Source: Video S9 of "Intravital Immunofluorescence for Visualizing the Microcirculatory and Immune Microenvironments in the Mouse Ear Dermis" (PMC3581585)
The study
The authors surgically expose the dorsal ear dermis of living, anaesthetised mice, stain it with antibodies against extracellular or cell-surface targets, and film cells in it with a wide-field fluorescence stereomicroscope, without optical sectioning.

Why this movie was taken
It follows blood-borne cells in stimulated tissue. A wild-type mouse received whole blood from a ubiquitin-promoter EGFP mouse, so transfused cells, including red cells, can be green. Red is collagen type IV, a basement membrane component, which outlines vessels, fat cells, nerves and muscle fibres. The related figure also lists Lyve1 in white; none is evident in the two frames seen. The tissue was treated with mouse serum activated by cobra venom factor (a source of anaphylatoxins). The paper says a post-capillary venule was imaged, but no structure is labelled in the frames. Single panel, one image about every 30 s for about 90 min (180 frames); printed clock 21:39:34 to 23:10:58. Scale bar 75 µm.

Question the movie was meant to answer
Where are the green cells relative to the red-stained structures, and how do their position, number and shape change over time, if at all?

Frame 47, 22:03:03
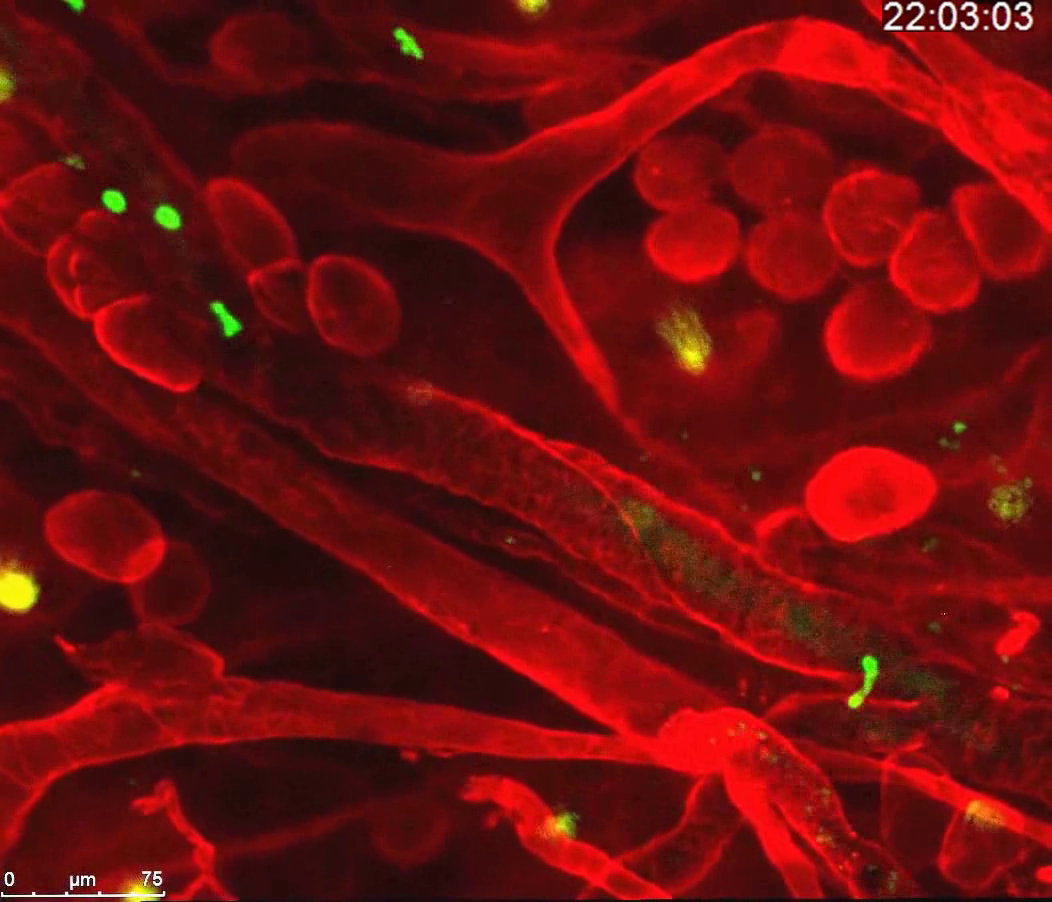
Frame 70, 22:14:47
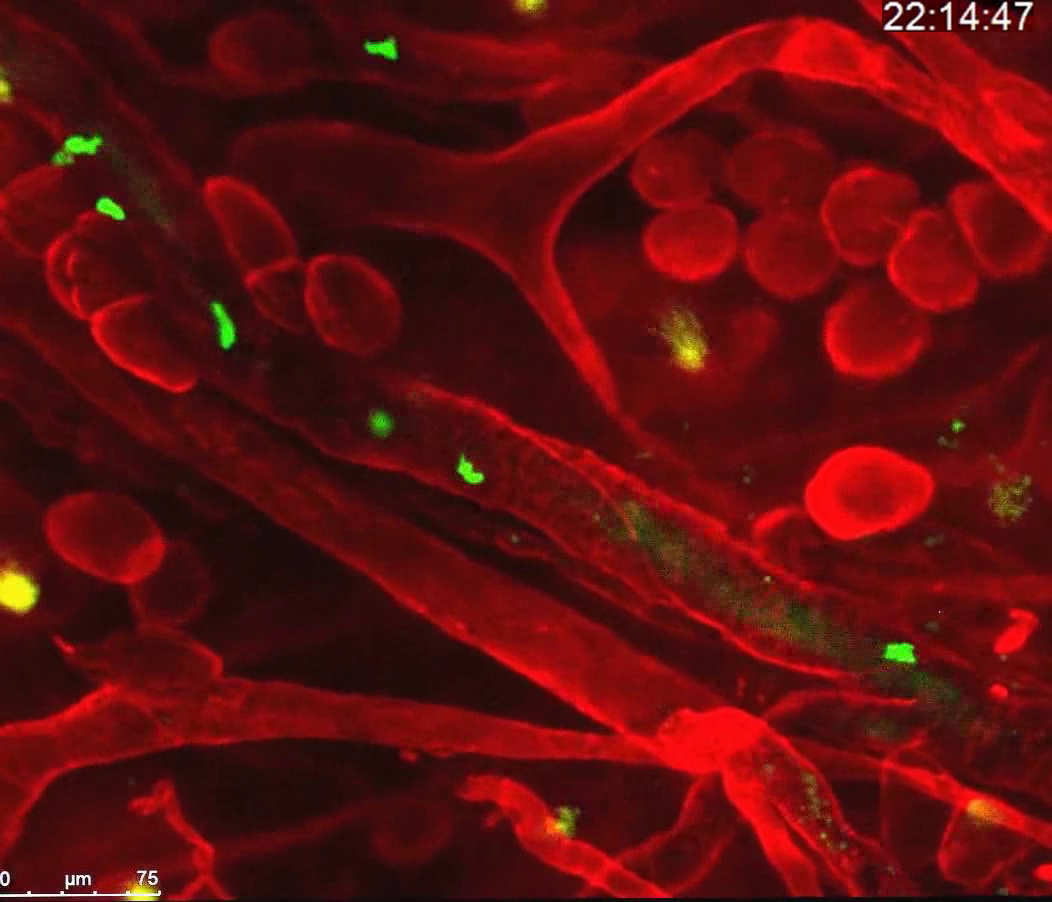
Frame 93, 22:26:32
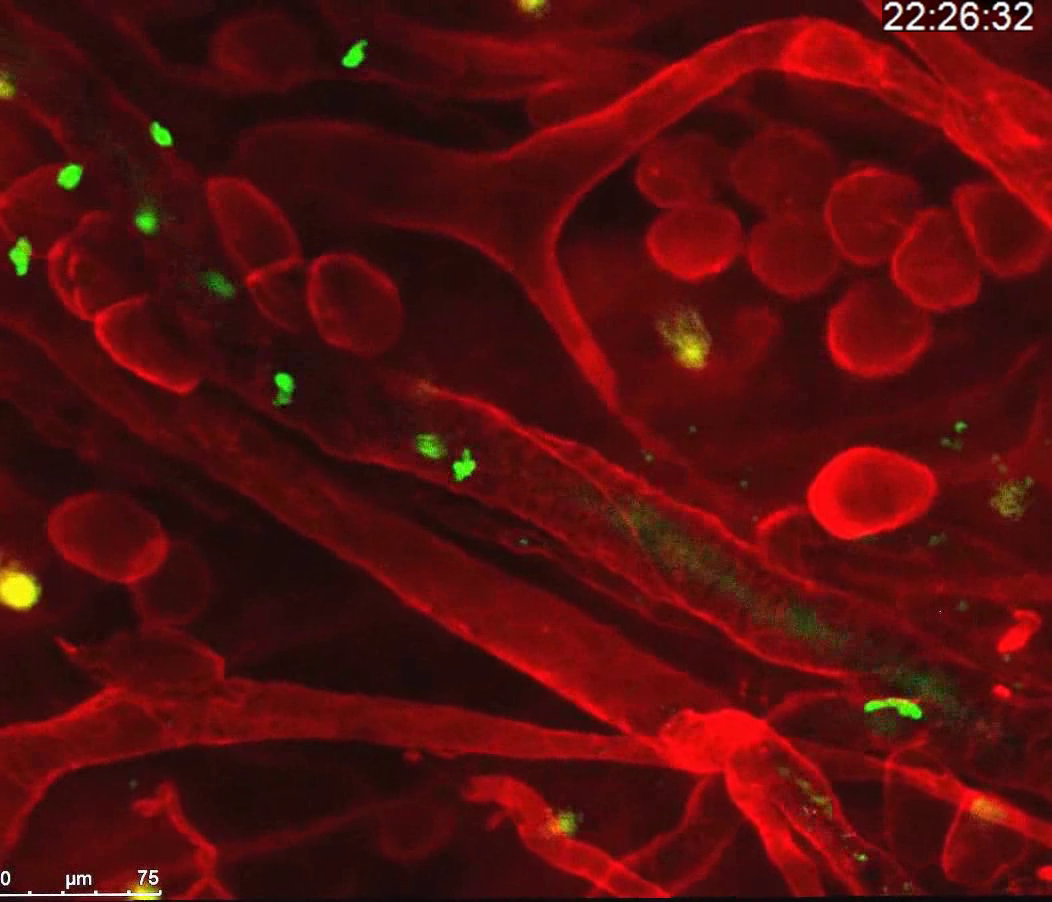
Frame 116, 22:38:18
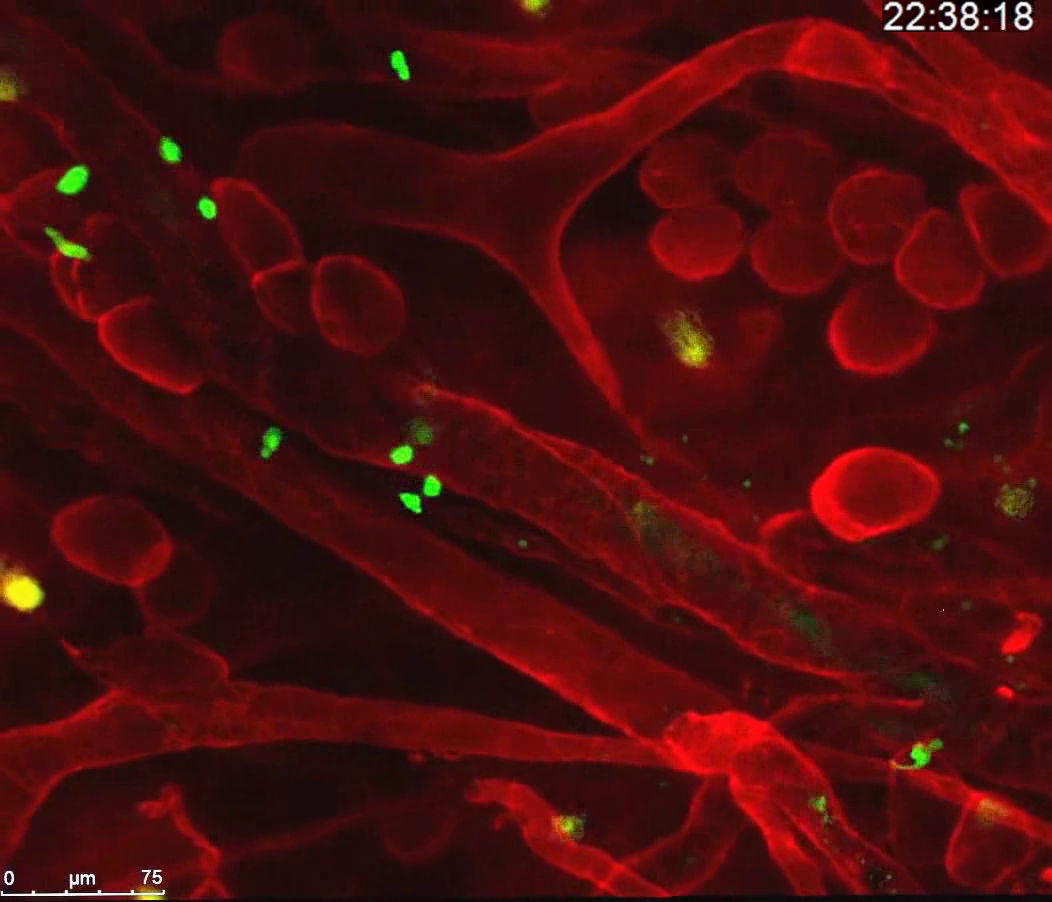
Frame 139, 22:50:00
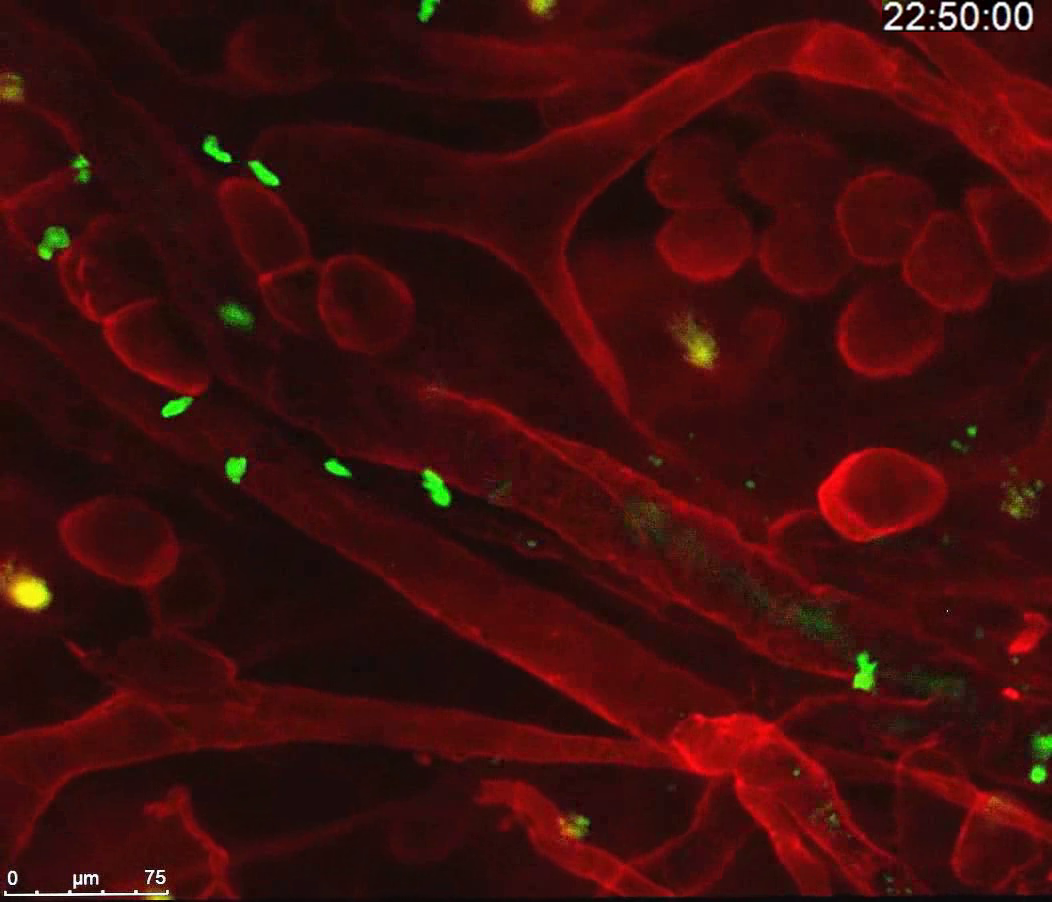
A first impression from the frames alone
A leukocyte shrinks to a dim speck that holds its place for about 25 minutes before a whole cell appears there; the sequence partly repeats. Seen: a whole EGFP cell (frame 31) is replaced by a small dim speck at nearly the same spot (frames 36-41). A speck stays there in most sampled frames to 87. A compact cell fills the spot at frame 93 and barely moves until about 133. It breaks into small pieces at 139, is gone by 144, is a speck at 149, a cell at 154, and a large soft round body by 159. The notes propose cells sinking and surfacing but do not explain the speck. Known: in wide-field a defocused cell should look larger and softer, not smaller. Inference: the cell may be mostly hidden under an adipocyte or vessel with one part still showing, sit in a hole in the wall, or be engulfed by a resident phagocyte. Unrelated debris plus separate cells remains possible.

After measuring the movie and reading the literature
Cell shrinks to a fragment beside a venule
At one corner beside an inflamed skin venule, a blood-derived cell dims to a small changing fragment in most frames for about 28 minutes before a whole cell shows about 9 µm away; squeezing through a hidden gap could explain it, but the tests that would separate this from several cells coming and going did not succeed.

In this inflamed ear dermis, green blood-derived cells crawl along and leave a venule. The first reader noticed one corner, where a fat cell's tip meets the venule margin, at which a cell shrank to a dim speck and a whole cell later appeared.

What is seen: the corner is empty in frames 1-22, then a cell slides in at 23-28. From frame 36 to 92, about 28 minutes, the visible object is small in 33 of 57 frames, intermediate in 12, cell-sized in 7 and undetected in 5 (two of those five, and some of the seven, are affected by a merging neighbour). So the speck is neither steady nor fixed. The whole cell that shows at frame 93 is about 9 µm from the speck's last place, after a fragment there at 92, and it stays for about 22 minutes. A second fading, with near-absence at 143-149, ends when a cell builds on the upper side at 149-152 and later moves away along the wall.

What counts against a special mechanism: watched at full frame rate, the corner looks like a cell passing back and forth across a line, with two lobes at 82, 139 and 149-151. But the same detector finds two lobes in 18% of 3086 blobs elsewhere and about 12% here, and changes on the two sides are not significantly opposed (r = -0.12; about 11% of shifted controls are as low). Small size at the speck's brightness is universal here (22 of 22) yet also found in 49% of objects elsewhere and 25% in the deep vessel segment. Two other sites dim and return for eight frames or more.

What is inferred: a leukocyte, or several in turn, partly hidden in a narrow cleft remains my first choice, at about 0.4. Separate cells (0.3) and simple depth with display scaling (0.25) are nearly as good. Engulfment and debris are unlikely. Mechanism, cell type and the cleft itself are untested; they need optical sections and junction markers. The other four movies opened could not test it.

The source paper reports extravasation here and describes cells that stop, squeeze and round up at lymphatic vessels, with the same caveat about missing depth. It does not describe this corner in what I read. Nearest known: PMC6456621, where neutrophils are held for over 20 minutes in the venular wall, move back and forth and leave by shared exits. What remains here is at most a poorly resolved further example.

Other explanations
1. Separate cells come and go, with one arresting at the lower spot within one 30 s step: about 0.3. FOR: cells do appear within one frame here (frame 148 near (60,92), frame 158 at (113,165)); the whole cell is 9 µm from the speck; exchange test not significant. AGAINST: the speck swells and shrinks in place; no visible neighbour at 92 is the new cell, though a blood-borne arrival would leave no track.
2. Depth, absorption by tissue or blood, and display scaling, with a cell simply sitting deeper for a time and no gap: about 0.25. FOR: 25% of 40 deep-vessel objects at matched peak are as small as the speck; one luminal cell fades from 555 to 403 px and is lost (frames 93-99); two other sites dim and return. AGAINST: 22 of 22 corner objects are small; several are sharp-edged. Also likely to contribute to explanation 1 above.
3. Engulfment by a resident phagocyte: about 0.03; no marker, and a bright whole cell later leaves.
4. Autofluorescent or pre-existing debris: about 0.02; absent in 1-22, green, changes size.

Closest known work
Nearest: PMC6456621 (opened, keyword passages). Two-photon, mouse cremaster: neutrophils remain >20 min between endothelium and basement membrane, move back and forth there, exit at shared sites ('hotspot II'; three cells in <5 min after a first one held >20 min), and one had both edges outside with its middle inside. Same: long hold at one site near a venule. Differs: layers resolved there, unresolved here. Left as new: only a poorly resolved example at an adipocyte-venule corner in ear dermis.
PMC9672103 (opened, keyword passages): about 20 min abluminal crawling; exit hotspots, commonly more than 3 neutrophils.
PMC3448630 (opened, keyword passages): neutrophils cross low-expression regions of basement membrane and pericyte gaps.
PMC2365620 (abstract only): stepwise passage with disappearance from the lumen and holding under endothelium.
PMC8437435, PMC9827561, PMC10503216 (abstracts only): endothelial hotspots.

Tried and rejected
Two-lobe shape as evidence of a gap: rejected as specific evidence (12% of corner blobs, 18% elsewhere). Anticorrelated exchange between sides: not significant. Blur excluded by size: only weakened, since 25% of deep-vessel objects at matched peak are as small. Constriction coinciding with a collagen IV line: not claimed, as the red profile is contaminated by colour artefacts around bright cells. Fixed debris: rejected (absent in 1-22, size changes). Yellow-body colour control: only 9 pixels, unusable. Spliced or duplicate frames: none evident. Drift: up to about 14 px by frame 161, corrected locally. Blink search elsewhere: 31 candidates in the first version, mainly in crowded or blood-filled regions; later version non-specific.

